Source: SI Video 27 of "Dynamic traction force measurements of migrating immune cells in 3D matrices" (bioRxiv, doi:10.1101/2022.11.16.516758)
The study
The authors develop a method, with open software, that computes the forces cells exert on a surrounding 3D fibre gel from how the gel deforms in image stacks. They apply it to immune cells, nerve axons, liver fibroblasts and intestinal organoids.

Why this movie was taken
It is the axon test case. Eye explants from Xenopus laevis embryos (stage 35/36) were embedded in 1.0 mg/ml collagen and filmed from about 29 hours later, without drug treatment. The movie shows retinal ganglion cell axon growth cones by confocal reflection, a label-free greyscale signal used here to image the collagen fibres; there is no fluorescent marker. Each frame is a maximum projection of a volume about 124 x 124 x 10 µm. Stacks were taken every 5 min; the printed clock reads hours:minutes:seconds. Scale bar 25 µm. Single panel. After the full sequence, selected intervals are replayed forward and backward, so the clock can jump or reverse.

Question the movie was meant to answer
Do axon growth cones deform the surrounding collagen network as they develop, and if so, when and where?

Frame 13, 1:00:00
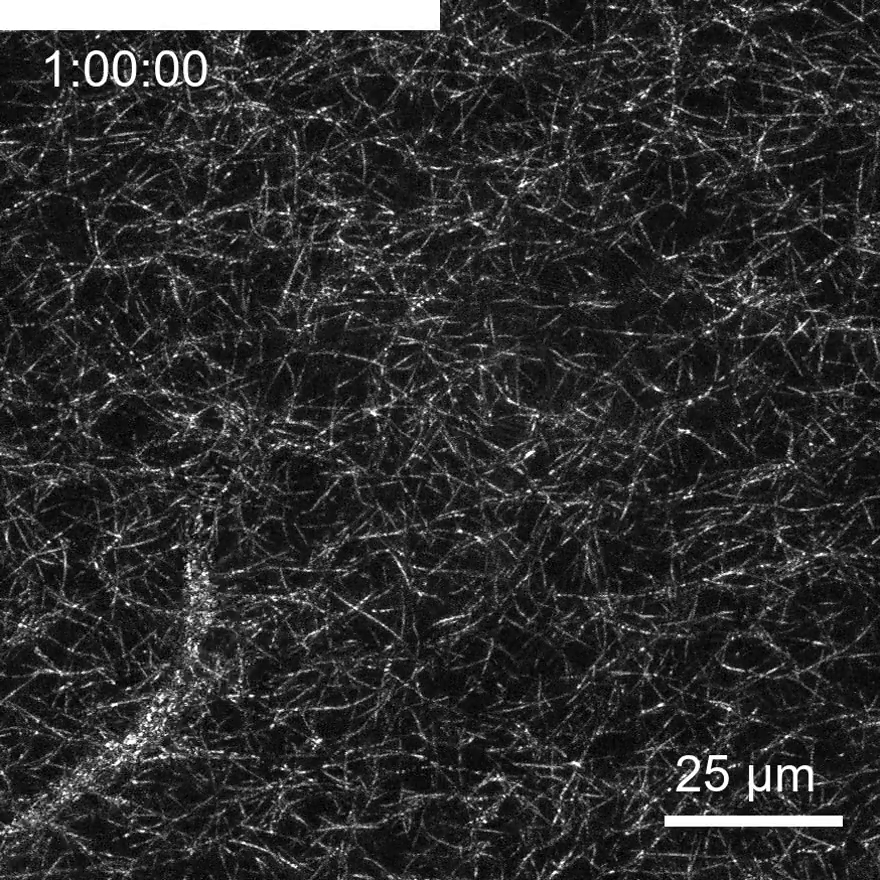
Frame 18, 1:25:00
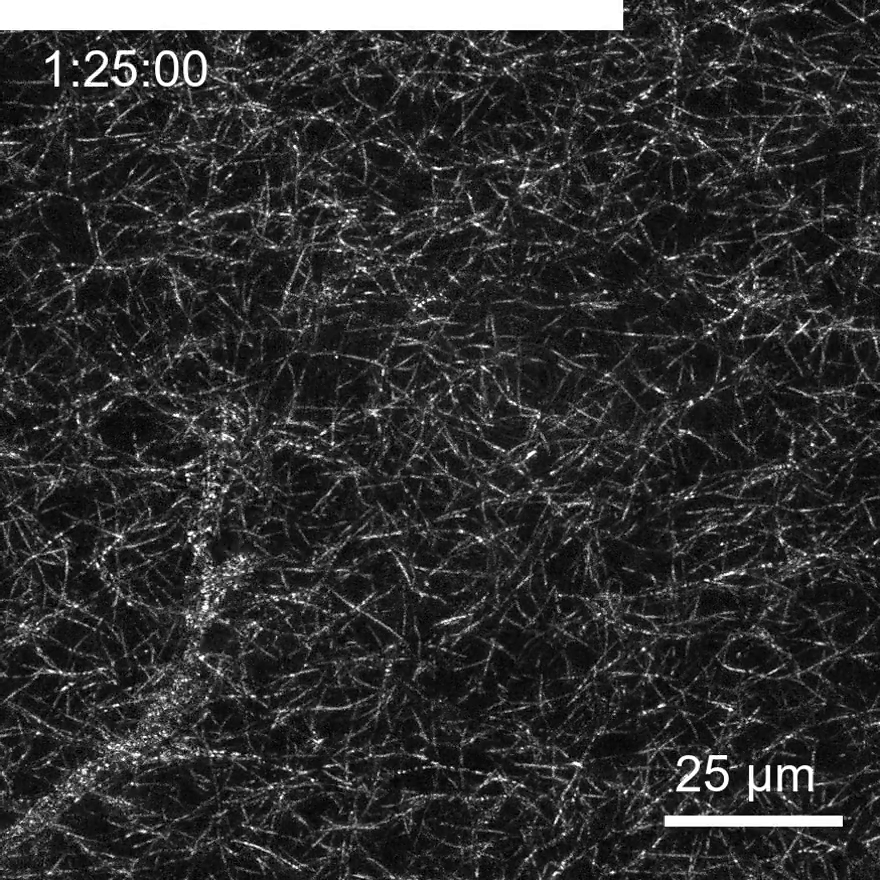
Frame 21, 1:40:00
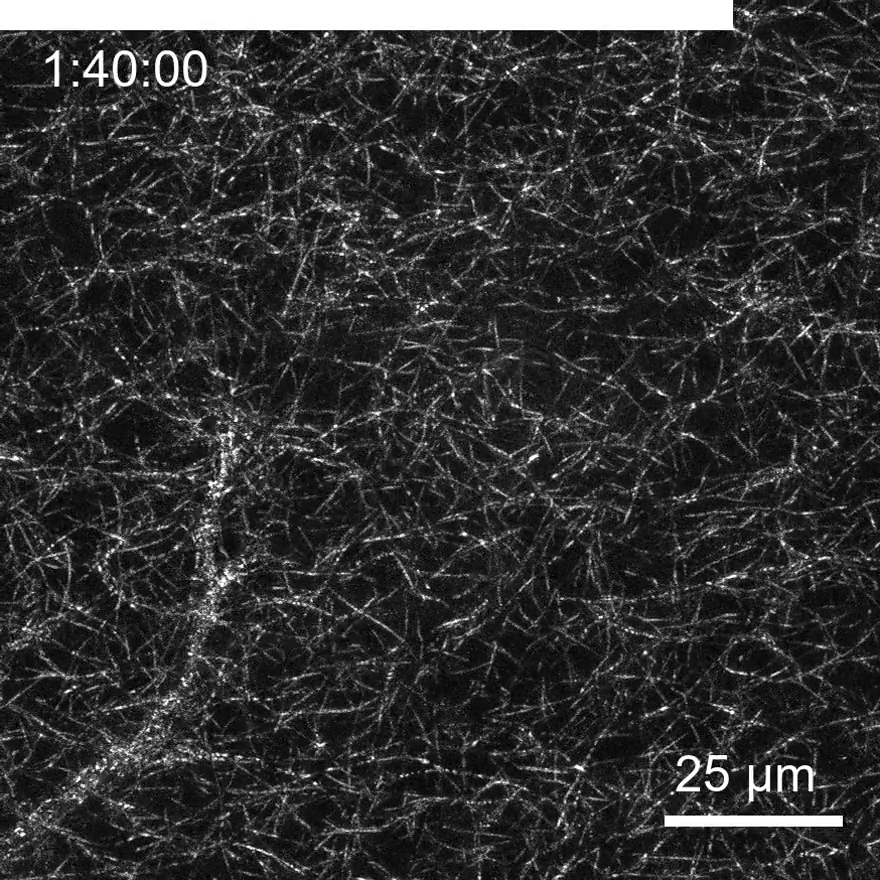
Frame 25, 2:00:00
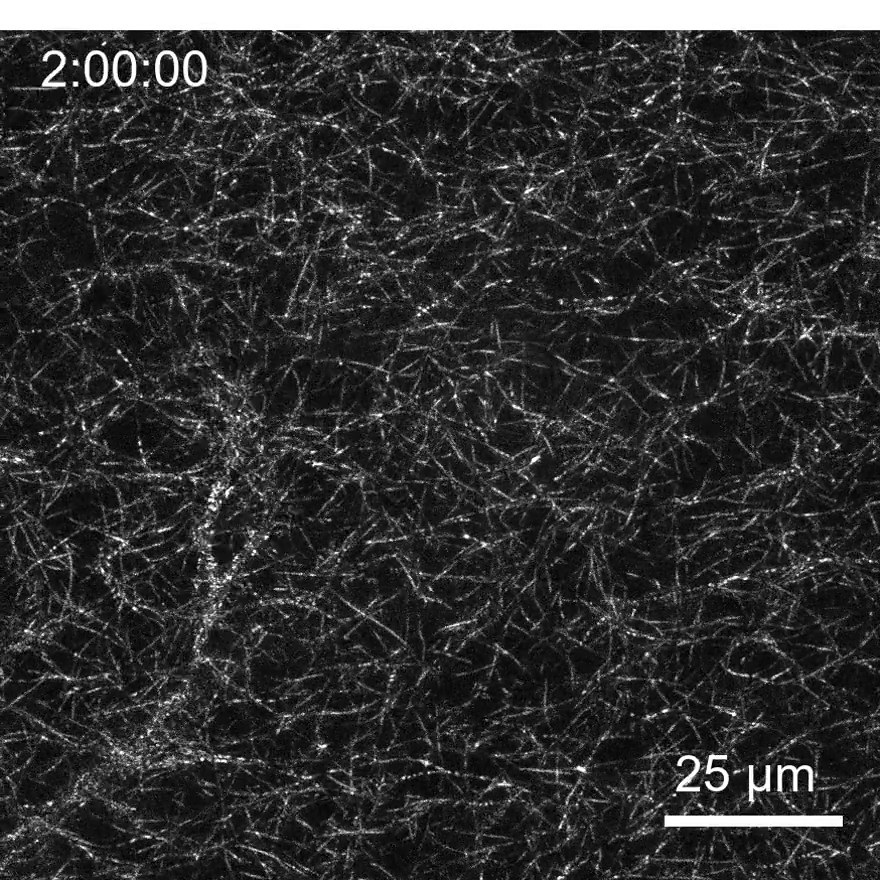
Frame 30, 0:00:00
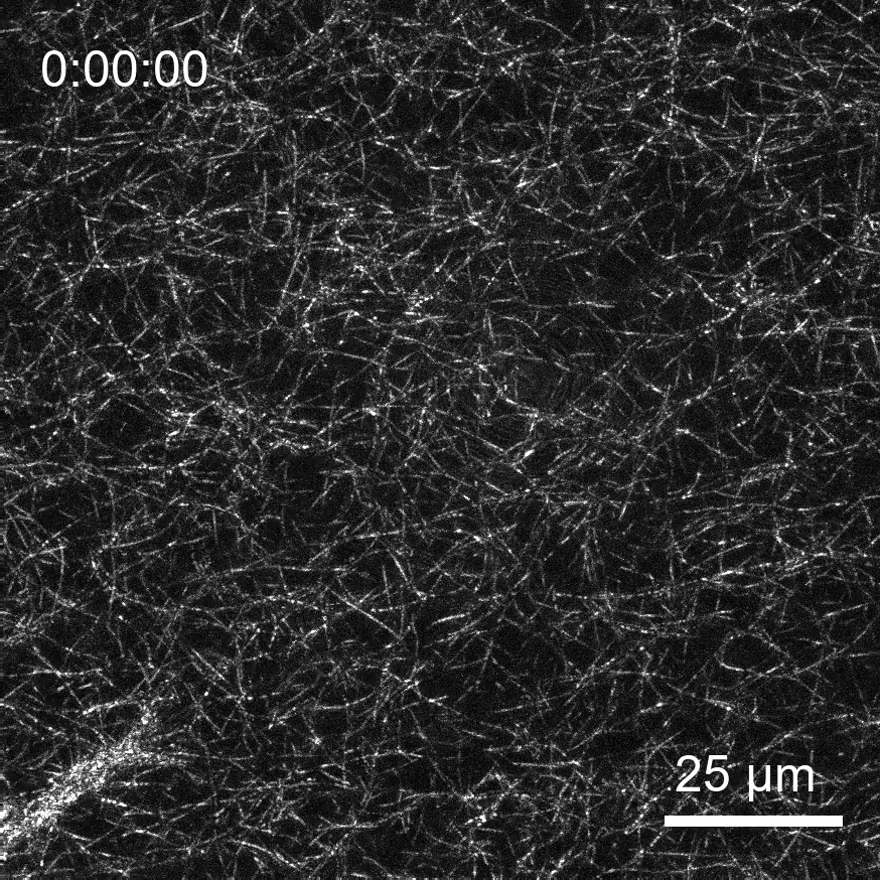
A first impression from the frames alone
The axon stalls and pulls hardest where it meets a bright, fibre-rich collagen patch that was there from the start. Seen: a cluster of bright fibres is present at 0:00 close to where the tip later stalls. From 1:25 the tip gains little, and the notes record the strongest convergence of collagen at 1:25-1:30, then a diffuse fan at the tip by 2:00. Inference: denser or better-connected fibres may offer more adhesion, or a barrier, so rearward flow couples better and loads the gel while extension slows. This gives the uncoupling of pull from speed a local matrix cause. Focus shifts during the strongest pull, and brightness reflects fibre orientation as well as density.

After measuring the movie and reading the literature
One strong axon tug in a dense patch
In one frog nerve fibre, one brief strong tug fell on a collagen-rich spot, but the fibre advanced during and after the tug and pulled at least as much over longer periods in ordinary collagen, so a link between dense collagen, stalling and pulling is not shown.

The key tests, many axons and 3D fibre density, cannot be run: there is one axon, one movie and one encounter. Those I could run mostly went against the proposed link, with two exceptions given below.

The first reader proposed that the axon stalls and pulls hardest in a bright, fibre-rich patch, so that the local matrix explains why pull and speed come apart.

Seen: the patch precedes the axon, at the 94th-97th percentile of projected brightness, one of several such spots. Between 1:25 and 1:30 nearby collagen moves inward by 0.12 µm on average, against at most 0.024 µm in control areas. Masking the axon leaves 0.091 µm. Debris in frame 19 does not explain it: the authors' replay pair, which skips that frame, gives 0.127 against 0.013.

It is the largest of 24 five-minute steps. Over 25 min it is not: with the axon masked, the strongest windows (0.168 and 0.176) come earlier at ordinary density, against at most 0.135 late. Initial density did not predict pull over 22 non-independent intervals, five of them in the patch.

The stall does not fit as described. The moving front is the zone that loses its frame-to-frame pattern. Before the pull, in the patch, its speed was 0.37-0.41 µm/min at two thresholds but only 0.08-0.13 at two others, against about 0.5 earlier. During and just after the pull it was 0.50-0.71. So a brief slowing in the patch is possible, in the reader's favour, but it preceded the pull; advance continued through the pull and ended later, 12-16 µm beyond the patch, where collagen is sparse in projection. The bright shaft end lingers near the patch, which may have suggested a stall. The front could include strained collagen, and the tip may leave the slab.

The second point in the reader's favour is that the largest abrupt step does fall in the patch. Against my own reading, pull exceeded a matched null in 22 of 24 intervals, so here it is variable rather than clearly on and off.

I favour coincidence of a fluctuating pull with a dense spot (about 60%; inference, cause untested). The paper already reports contractile phases and replays this one. Its figures of the experiment show one deformation field beside the short early axon and bulk gel rheology, nothing on local density. Papers opened concern bulk stiffness, flat substrates or cell-made densification. What remains new is one coincidence, worth testing over many axons.

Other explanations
1) Local matrix cause (grip or barrier). For: largest step in a dense spot; slowing before it at thresholds 0.16 and 0.20. Against: larger masked 25-min pull at ordinary density, little pull for the first 15 min in the patch (15->18: 0.006), no slowing during the pull, no density relation. n=1 encounter cannot exclude it. About 20%.
2) Change of cone state: fan, side branch and end of advance after the pull. Not separable from chance in one axon. About 15%.
3) Artefact (drift, focus, debris). Drift reaches about 9 px and late far-field nulls rise to 0.03-0.07 even with debris removed, so late 25-min values are less certain. Against, for the 1:25-1:30 pull: replay pair 0.127 against 0.013. About 5%. The late plateau could still be the tip leaving the 10 µm slab.
4) Front position: strained collagen also loses correlation, so the front may overstate the cell's advance.

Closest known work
Nearest: the source preprint 10.1101/2022.11.16.516758 (opened): same movie and the same contractile phase. Left as new: only the coincidence with a pre-existing dense spot, seen once.
PMC4493769 (passages opened): review; Table 2 lists longer neurites in softer 3D collagen gels and it discusses clutching of retrograde flow. Bulk gels, not a local patch with measured pull.
PMC4624864 (passages opened): fluctuating growth-cone traction, rat DRG; no local fibre density.
PMC4870373 (passages opened): large fan-shaped Aplysia cones pause and can leave the pause by branching; flat substrate, no force.
PMC5635002 (passages opened): breast cancer cells densify collagen by pulling; reverse direction, here the patch preceded the axon.
PMC6333438 (search listing only): Xenopus retinal axons follow a brain stiffness gradient; no collagen fibres or traction.

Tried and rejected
Not runnable: many axons, 3D density and connectivity, depth of patch versus tip (only a 10 µm projection), drug-relaxed reference. Brightness tip tracking failed in the patch; connected-component tracking broke late. The first speed result (0.53 before, 0.54 crossing) mixed an approach step into the crossing and omitted two debris intervals; it is withdrawn in favour of the threshold series in a check, which shows slowing before the pull at some thresholds. The first density correlation contained bad front points and was replaced. The first 25-min comparison was unmasked; the masked one is in a check. Three of the last four masked windows lack enough patch windows for a fixed-centre value, as do 17->22 (no value in 17->22, 18->23, 19->24, 20->25).

